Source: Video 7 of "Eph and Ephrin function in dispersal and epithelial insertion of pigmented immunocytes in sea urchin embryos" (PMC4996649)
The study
The authors use embryos of the purple sea urchin, Strongylocentrotus purpuratus, which has one Eph receptor and one Ephrin ligand. They examine where receptor and ligand are found, and test what they do as pigmented immunocytes leave the vegetal plate, migrate and reach the ectoderm.

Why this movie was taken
It is part of the basic description of the dorsal ectoderm, the epithelium that borders the blastocoel (the inner cavity) on its basal side. Eggs were injected with RNA encoding Lifeact-GFP, which binds filamentous actin, so green reports F-actin in living cells. No inhibitor or morpholino is mentioned. Single panel, one channel, confocal, with no printed clock, labels or scale bar. The caption gives a 30 min sequence; the related figure legend gives 4 frames per min (about 15 s apart), so 105 frames would be about 26 min. The embryo's exact age and the orientation of the view are not stated. Cells in the blastocoel can also carry the label.

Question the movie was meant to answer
Where is F-actin in and around the dorsal ectodermal cells, and how does its arrangement change, if at all, over time?

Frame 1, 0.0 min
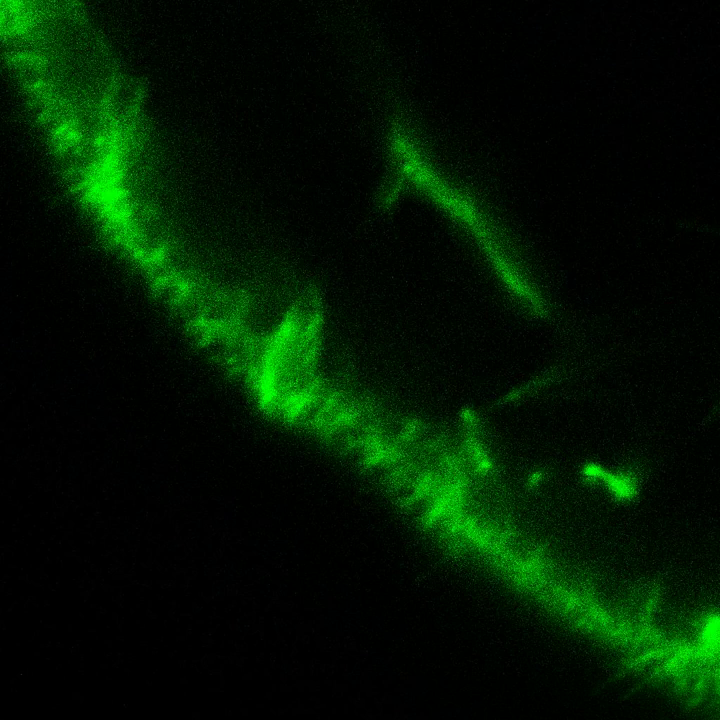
The dorsal ectoderm is a one-cell-thick epithelium whose apical face meets the outside and whose basal face borders the blastocoel. In such epithelia, cortical actin and its motors hold cell shape and tension, apical actin supports microvilli, and lateral actin backs the cell contacts. In this embryo, pigmented immunocytes leave the vegetal plate, migrate and reach this ectoderm, where Eph–Ephrin signalling may influence them. With no perturbation mentioned, this movie provides a baseline: where the ectoderm keeps its F-actin, and whether that pattern is steady or remodelled.

At the start, the ectodermal cells hold most of their Lifeact-labelled F-actin in a strong band along the convex, presumably apical, side. Short streaks across that band are probably microvilli or other bundled protrusions, seen partly obliquely. Lateral actin is mostly faint, but near the middle two stronger tracks run inward and nearly meet, probably outlining one cell's sides, though an inserted cell is possible. No comparable continuous basal band is evident.

Deeper in, a long branched strand and a compact, two-lobed body carry F-actin; these are probably processes or parts of mesenchymal cells in the blastocoel, some perhaps contacting the basal surface. Their identity, and whether anything moves, cannot be judged from one frame.

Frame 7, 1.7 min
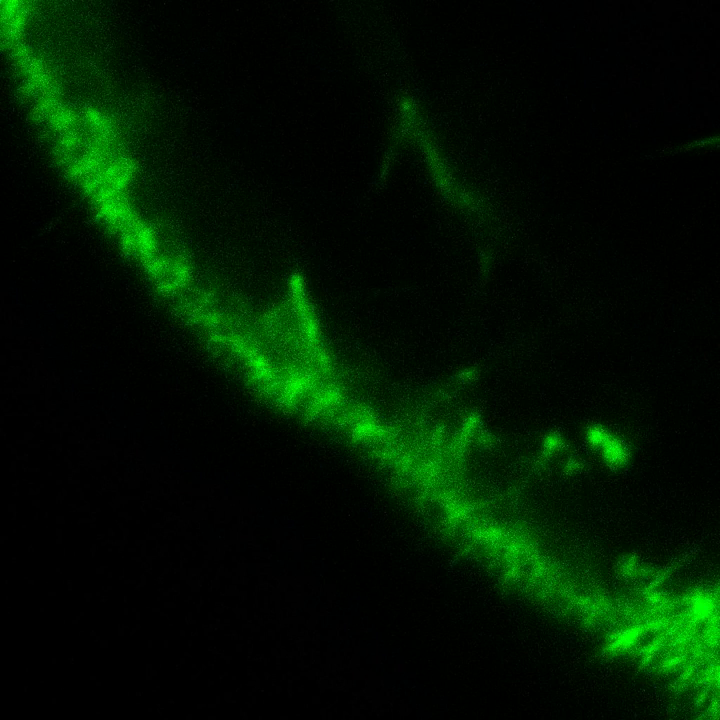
The ectoderm keeps its apical F-actin band while actin on its basal side and in the blastocoel rearranges within tens of seconds. The band's short streaks vary in detail, but it stays continuous, as expected of a standing apical array whose filaments may still turn over.

In the wedge-shaped cell, the two lateral tracks converge to a basal point by about 0.9 min; one then fades while the other sharpens and ends in a bright tip. This could be cortical actin redistributing or a basal protrusion forming, but a slight tilt of the embryo would also bring a different edge into the section.

Near the basal surface, short rods appear and change shape between successive views, and a small spot beside the nearly stationary two-lobed body enlarges, with a faint strand toward the epithelium by 1.7 min. These are probably filopodia-like processes, from mesenchymal or ectodermal cells. The long branched strand forks at its far end, then dims and appears shorter: it may be retracting or leaving the focal plane.

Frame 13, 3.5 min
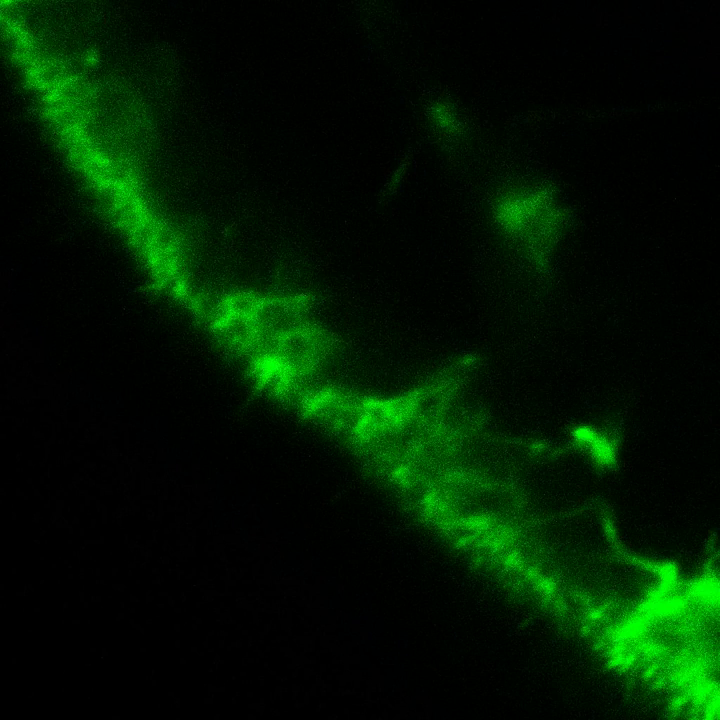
The ectoderm keeps its apical F-actin band, while actin-rich processes on its basal side repeatedly form, join and disappear. The wedge-shaped cell's sharp edge and tip are lost from about 2.3 min, leaving a lower, rounded outline with small loops. This fits cortical remodelling or withdrawal of a basal projection, though a shifted section could also change the outline.

Thin strands now appear to bridge the epithelium and the two-lobed body, which barely moves. The small spot's link switches from a lower to an upper strand, with both visible at 2.6 min. Below it, an isolated rod at 2.9 min becomes, by 3.5 min, part of a long kinked process rooted in the strongly labelled stretch of the epithelium, with a fine branch toward the neighbouring ectoderm. Such changes suggest filopodial exploration. The kinked process, with its root in the epithelium, is probably ectodermal: this study's membrane-GFP movie of the same tissue is described as showing thin processes extending and retracting from the basal surface of dorsal ectodermal cells. Who owns the other strands, and whether any makes true contact, remains unresolved.

Deeper in the blastocoel, the long strand's main limb fades by 2.0 min; an angular body appears near its far end at 3.2 min. This is probably a cell or lamella entering the focal plane, or a process gathering into a broader one.

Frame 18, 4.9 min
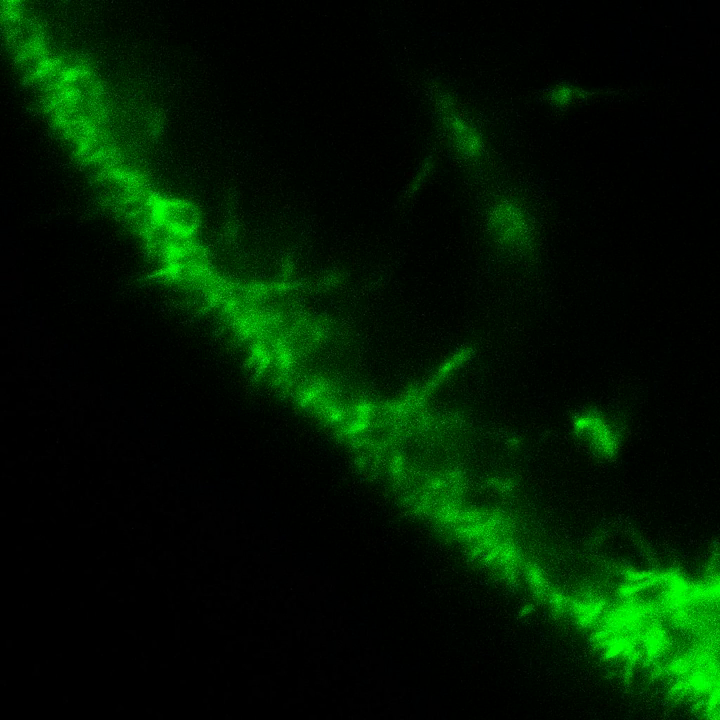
The basal side of the ectoderm keeps putting out and withdrawing actin-rich processes while the apical band stays continuous. The kinked process gives the clearest cycle: its fine branch reaches the neighbouring ectoderm by 3.8 min, the strand still bends sharply at 4.0 min with a second strand below it, then is nearly straight at 4.3 min. By 4.6 min it ends free and about 30% shorter in span, and only a faint arch is left at 4.9 min. Straightening just before the far end comes free suggests brief attachment under tension, then release and retraction, though drift out of focus could contribute.

The former wedge-shaped cell loses its rounded loops, while its upper edge sprouts a side branch at 4.3 min and then thins. Nearby, a basal spike at 4.3 min is replaced by a closed ring that persists, perhaps a curled protrusion, ruffle or bleb-like cortex. Further along, a broad fan narrows into one straight rod, consistent with filament bundling.

In the blastocoel, strands linking the two-lobed body fade but the body stays. The angular body shrinks by 3.8 min, favouring a transient lamella or focal-plane crossing. A swelling on a newly visible thin strand shifts along it from 4.3 min, perhaps carried cell material.

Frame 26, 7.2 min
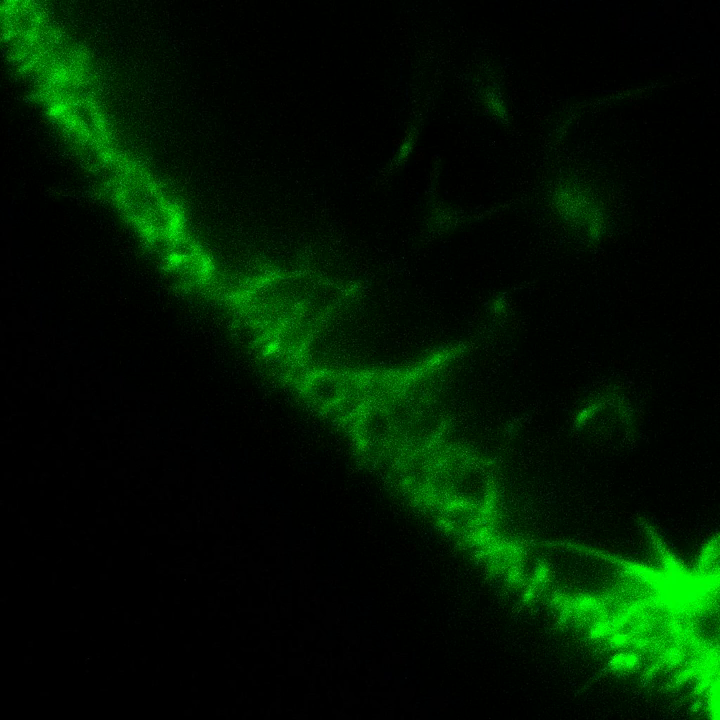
A strongly labelled, star-shaped cell becomes distinct in the epithelium and sends a long process along the basal side of its neighbours. Its hooked projection at 5.2 min uncurls into a straighter spike by about 6.3 min, while a tapered arm lengthens toward the neighbouring ectoderm and appears to meet its basal surface by about 6.9–7.2 min. This suggests actin polymerisation driving a filopodium. The cell's signal runs without a gap into apical streaks that are brighter than those of most neighbours, so it is probably an ectodermal cell extending processes from its basal surface; this study's membrane-GFP movie shows similar basal tufts on dorsal ectoderm. An immunocyte already inserted in the ectoderm is the main alternative. The earlier kinked process was rooted in the same stretch and probably belonged to the same cell, although focus may have revealed part of it. On the outer side, a thin straight process longer than the apical streaks projects from about 6.1 min.

The ectoderm keeps its apical band, but F-actin increasingly outlines rounded, dark spaces, and the earlier basal ring is gone by 5.8 min. The straight basal rod persists, its base spreading into a curved edge; beside it, two strands nearly meet at a basal point. These could be cortical edges or thin protrusions under tension. The two-lobed body dims to a streak and several blastocoel strands change together, so a focal shift probably contributes.

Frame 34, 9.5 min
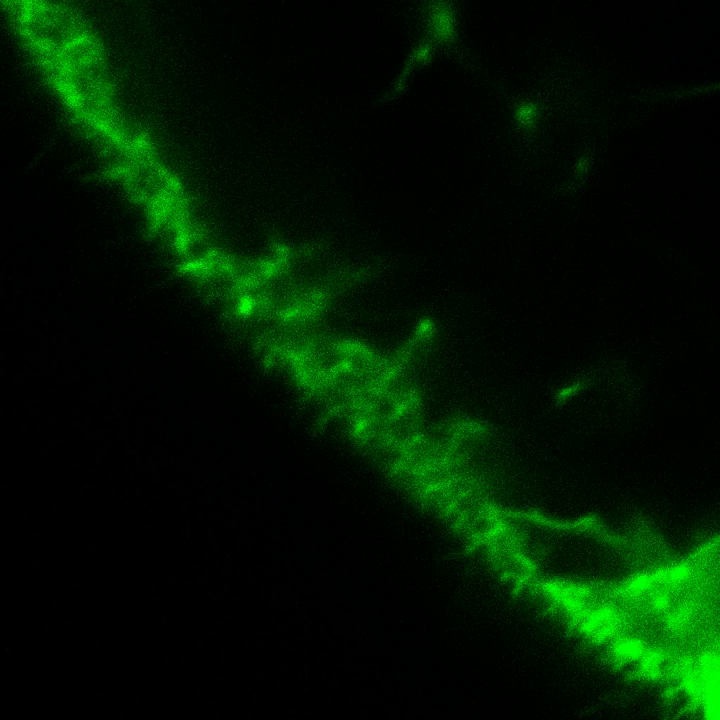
The star-shaped cell loses its separate spikes and broadens on its blastocoel-facing side, while its long process keeps its far end at the neighbouring epithelium. The spikes are gone by 8.4 min and a straight-edged sheet replaces the compact star by 9.2 min, perhaps as filopodial actin gives way to a spreading lamella, though a different depth of the same cell could look similar. The process kinks near the cell at 7.5 min, pulls straight by 8.4–8.7 min, then buckles again. A fixed end with a changing shaft supports adhesion under varying tension, more lasting than the earlier kinked process.

The straight basal rod reaches the small blastocoel spot at 7.5 min, then shortens to a knob-tipped stub, consistent with filopodial retraction. Farther along, a thin strand briefly links a deeper body to the basal ectoderm at 8.1 min, disappearing as that body compacts.

The apical band persists, but the rounded spaces give way to short streaks all along the ectoderm, so focal drift probably contributes.

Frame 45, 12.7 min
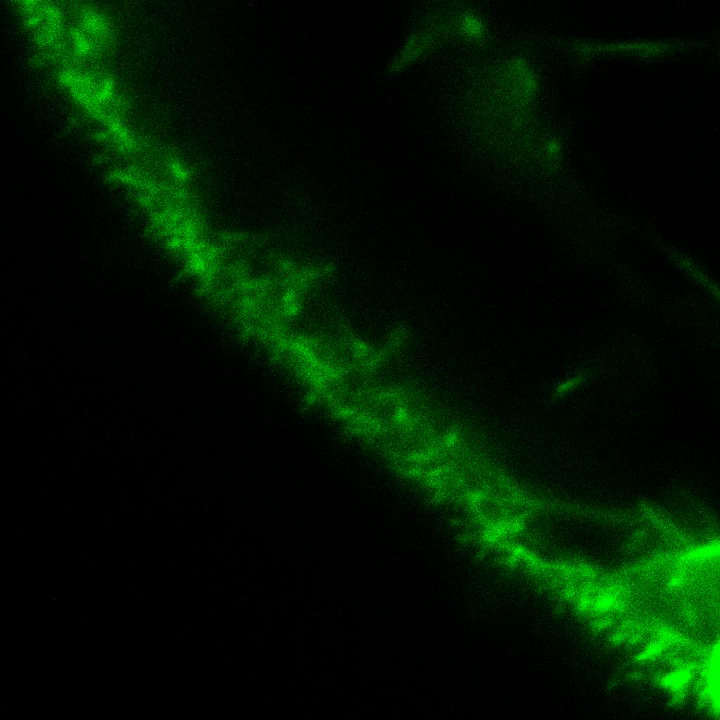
The star-shaped cell appears to keep its long process anchored to the basal ectoderm while its own cortex reorganises. The process pulls straight by 10.1 min, then fades until it is barely visible at 11.5 min. It returns faintly along much the same course by 12.1–12.7 min, so it more likely thinned or left focus than detached and regrew. Meanwhile F-actin gathers near its base at 10.7–11.5 min, then resolves into a strong edge with a new oblique spike reaching the process. This could be a contractile or branched actin patch giving way to bundled protrusion.

In the blastocoel, a diffuse cell body emerges at 10.7 min around the earlier compact spots, with a long trailing strand. It looks spindle-shaped at 11.5 min and broader by 12.7 min, when the strand looks separate. The spots were therefore probably parts of a mesenchymal cell entering the section, rather than a body that had compacted.

The ectoderm's apical band persists, and its knob-tipped basal stub shortens and dims.

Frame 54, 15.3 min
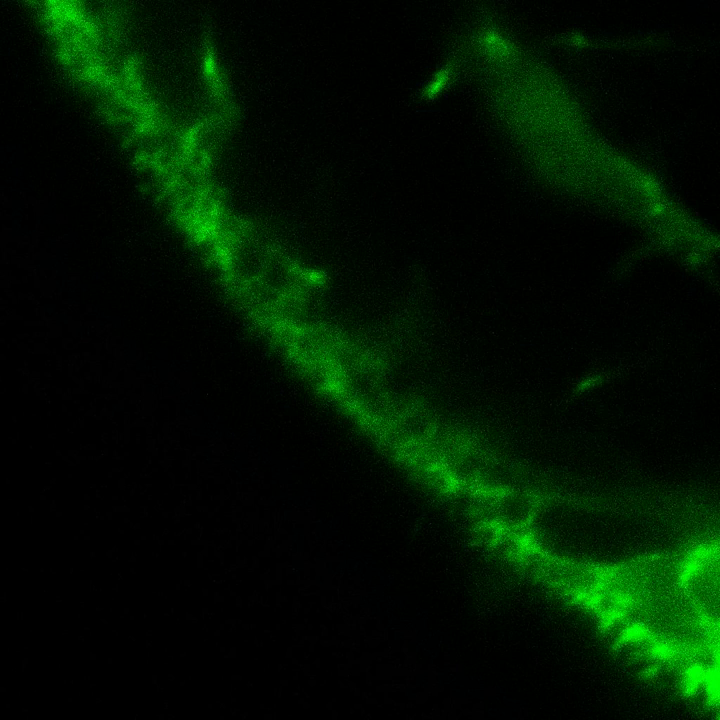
The dorsal ectoderm keeps its apical F-actin band while its basal cortex goes on reorganising. Near the former wedge-shaped cell, a thin strand arches over a dark space by 13.6 min and becomes part of a rounded outline by 14.4 min, where F-actin concentrates at a basal tip that persists to 15.3 min. This suggests a cell edge bulging and a small protrusion forming there, though the owner is unclear.

Farther along, a new kinked process reaches the basal surface at 15.0 min and brightens away from it by 15.3 min. It could be a mesenchymal filopodium swinging into the section or a process growing from the ectoderm itself; nothing visible yet decides between them.

The blastocoel cell breaks up into separate spots by 13.8 min, then reappears as a large tapered spindle joined to its strand. This supports one elongated mesenchymal cell crossing the focal plane, not the separation suggested at 12.7 min.

The star-shaped cell's long process stays anchored, but its oblique spike is gone by 14.4 min; by 15.3 min the process is diffuse and the cell's strong edge has curved into a partial ring. The epithelium also shifts slightly, so drift may contribute.

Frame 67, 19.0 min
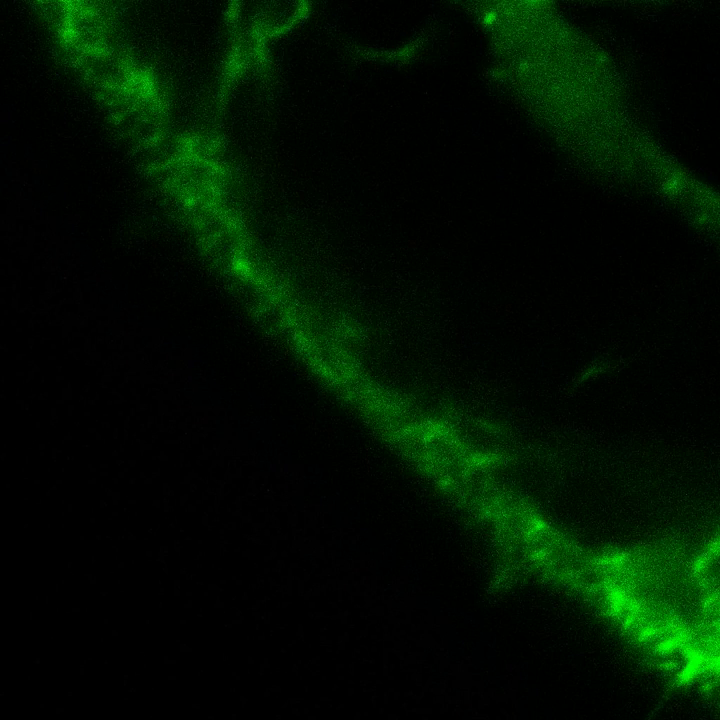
Processes on the basal side of the dorsal ectoderm keep reorganising, while the epithelium retains its apical F-actin band. The process that reached the basal surface at 15.0 min becomes a straight, strong strand by 16.4 min and keeps its foot there. A small elongated outline appears beside it at 17.3 min, then gives way to loops and, by 19.0 min, a fork with a hooked arm. This suggests a lasting attachment supporting new branching, though another cell's process may have entered the section.

In the star-shaped cell, F-actin concentrates at the corner where it meets the neighbouring ectoderm by 15.9 min, extends as a thin edge by 16.4 min, then disperses by 17.3 min, perhaps a brief contractile or adhesive patch. Its long process fades into haze by 17.9 min while short rods remain near its former foot; detachment cannot be separated from focus loss. On its outer side, a thin straight process projects past the apical streaks from 16.4 min, and a faint pointed tuft forms on the neighbouring apical surface.

The blastocoel cell rounds, with a narrow neck, by 16.4–17.3 min, then broadens again, consistent with shape change or focal drift. The basal tip seen at 15.3 min is gone by 16.4 min, so it was transient.

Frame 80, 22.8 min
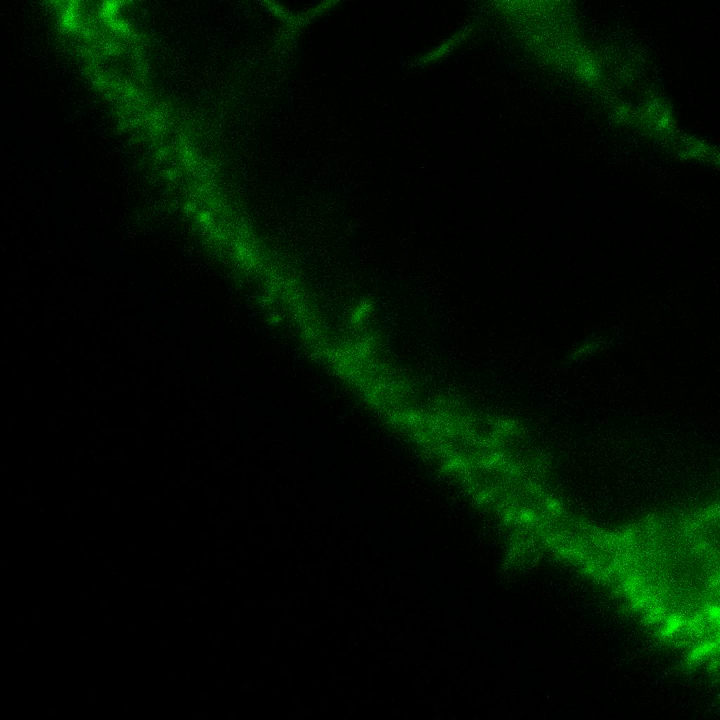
The dorsal ectoderm probably puts out a filopodium of its own into the blastocoel. A straight process rooted at the basal surface is absent at 19.3 min and already near full length at 19.6 min, so it either extended within about 17 s or swung into the section. It keeps roughly that length until 21.6 min, hooks at its tip from 21.9 min and is a compact rod near the surface by 22.8 min. A fixed root with a curling, shortening free end fits buckling and retraction into an ectodermal owner; this study's membrane-GFP movie is described as showing such processes on dorsal ectodermal cells. A mesenchymal process crossing the section remains possible.

Apically, F-actin streaks converge into a pointed tuft that is sharpest at about 19.6–21.6 min and softer, but still present, at 22.8 min, while the surrounding band persists. In the membrane-GFP movie similar tufts sit at the base of beating cilia, so this may be a microvillar collar around one. Beneath the strongly labelled cell, a separate thin process stays straight outside the apical streaks until about 22.5 min.

The forked process condenses above the ectoderm, and by 22.8 min it is a Y-shaped junction deeper in, with only a faint trail to its foot; its attachment is therefore less certain than I suggested. The star-shaped cell loses its partial ring and its blastocoel-facing side becomes more uniform. The blastocoel spindle breaks into spots, then returns tapered, again favouring focal crossing.

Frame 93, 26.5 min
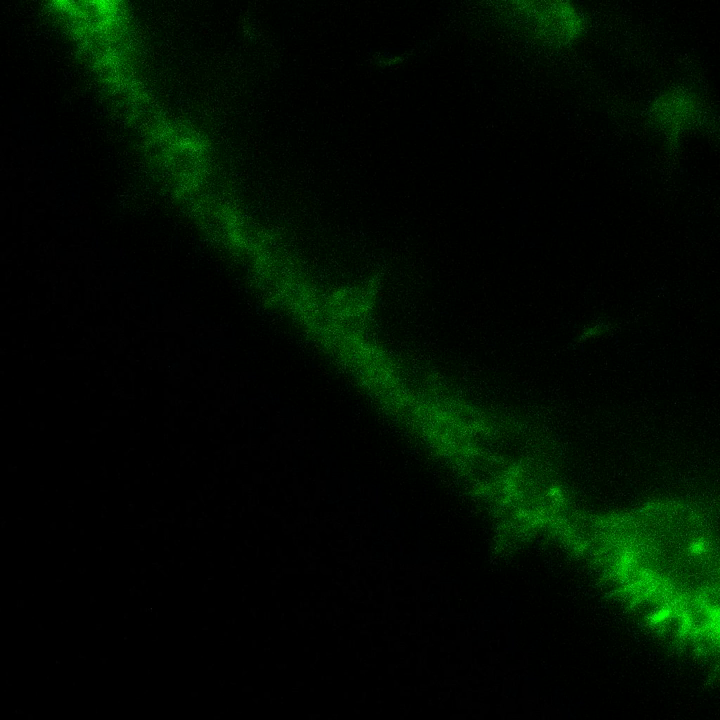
The ectoderm probably renews short basal protrusions at the same site: the rod near the surface shrinks to a compact dot at 23.4 min and is lost by 23.9 min, completing its apparent retraction, then a low bump from about 25.7 min becomes a triangular projection with a fine spike by 26.5 min. Regrowth there favours ectodermal ownership, though a mesenchymal process entering focus remains possible. The Y-shaped junction disappears; near its former foot, a knob at 23.9 min becomes hooked, then a small ring.

The cell that was star-shaped now domes into the blastocoel around a darker round interior, probably its nucleus, above its own strong apical streaks. Domed cells in this study's membrane-GFP movie of dorsal ectoderm look alike, so it is probably a flat ectodermal cell bulging over its nucleus. Its basal side carries F-actin foci: one peaks at 23.9 min and fades by 24.8 min, and another appears at about 25 min and persists to 26.5 min. These may be actin patches or protrusions seen end-on. The blastocoel cell sends out a thin process at 23.9 min, becomes tapered, then separates into two bodies in this section.

The apical band persists, though its peak signal over ordinary ectoderm is about 35–55% below that at the start while the strongly labelled cell's is almost unchanged, and its pointed tuft remains recognisable. The apical arrangement thus stays steady while basal and mesenchymal actin rearranges within minutes.

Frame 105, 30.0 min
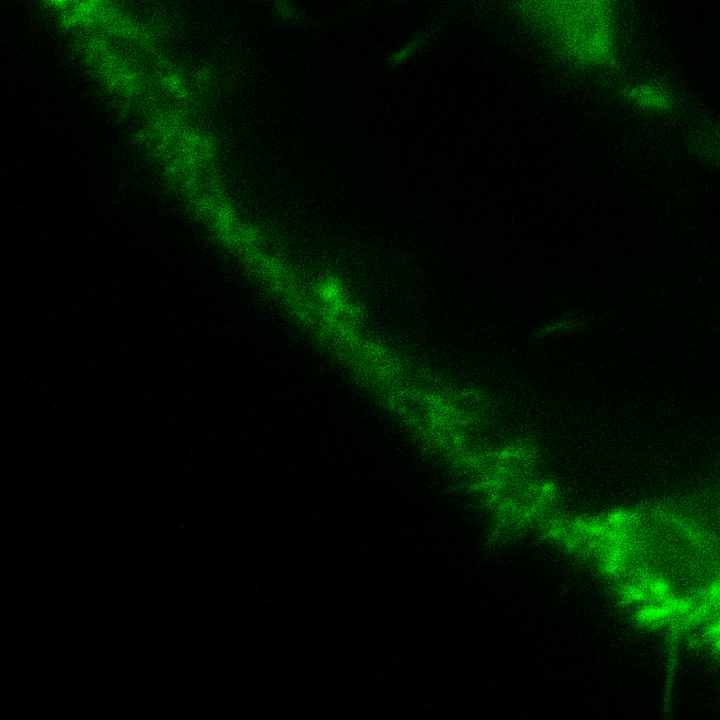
The ectoderm completes another cycle of basal protrusion at the same site. The triangular projection narrows to a taller spike by 27.7–28.3 min, then collapses to a low bump at 28.8 min and a compact, F-actin-rich knob by 30.0 min. This resembles the earlier retraction and strengthens the case for ectodermal ownership.

In the domed cell, the focus that had persisted since about 25 min is brightest at 27.1 min and then reaches the edge of the view, so its end is not seen. A spot at the corner where the cell meets the neighbouring ectoderm, faint from 27.4 min, grows into a strong patch by 28.8–29.4 min and spreads along the cell edge by 30.0 min, perhaps a contractile or adhesive patch. On this cell's outer side, a long thin process is blurred at 28.0–28.6 min and clear from 28.8 min, close to where one stood at 16.4–22.5 min. It stays nearly straight, whereas the beating cilia in this study's membrane-GFP movie break into dashes as they are scanned. It could be a non-beating cilium containing unbound Lifeact-GFP or a long actin protrusion; another movie of the study is described as showing an inserted immunocyte sending a single process to the outside, so that too is possible.

The two blastocoel bodies are joined by looping strands at 27.1–27.7 min, so their separation at 26.5 min was probably a sectioning effect. The apical band and tuft persist.

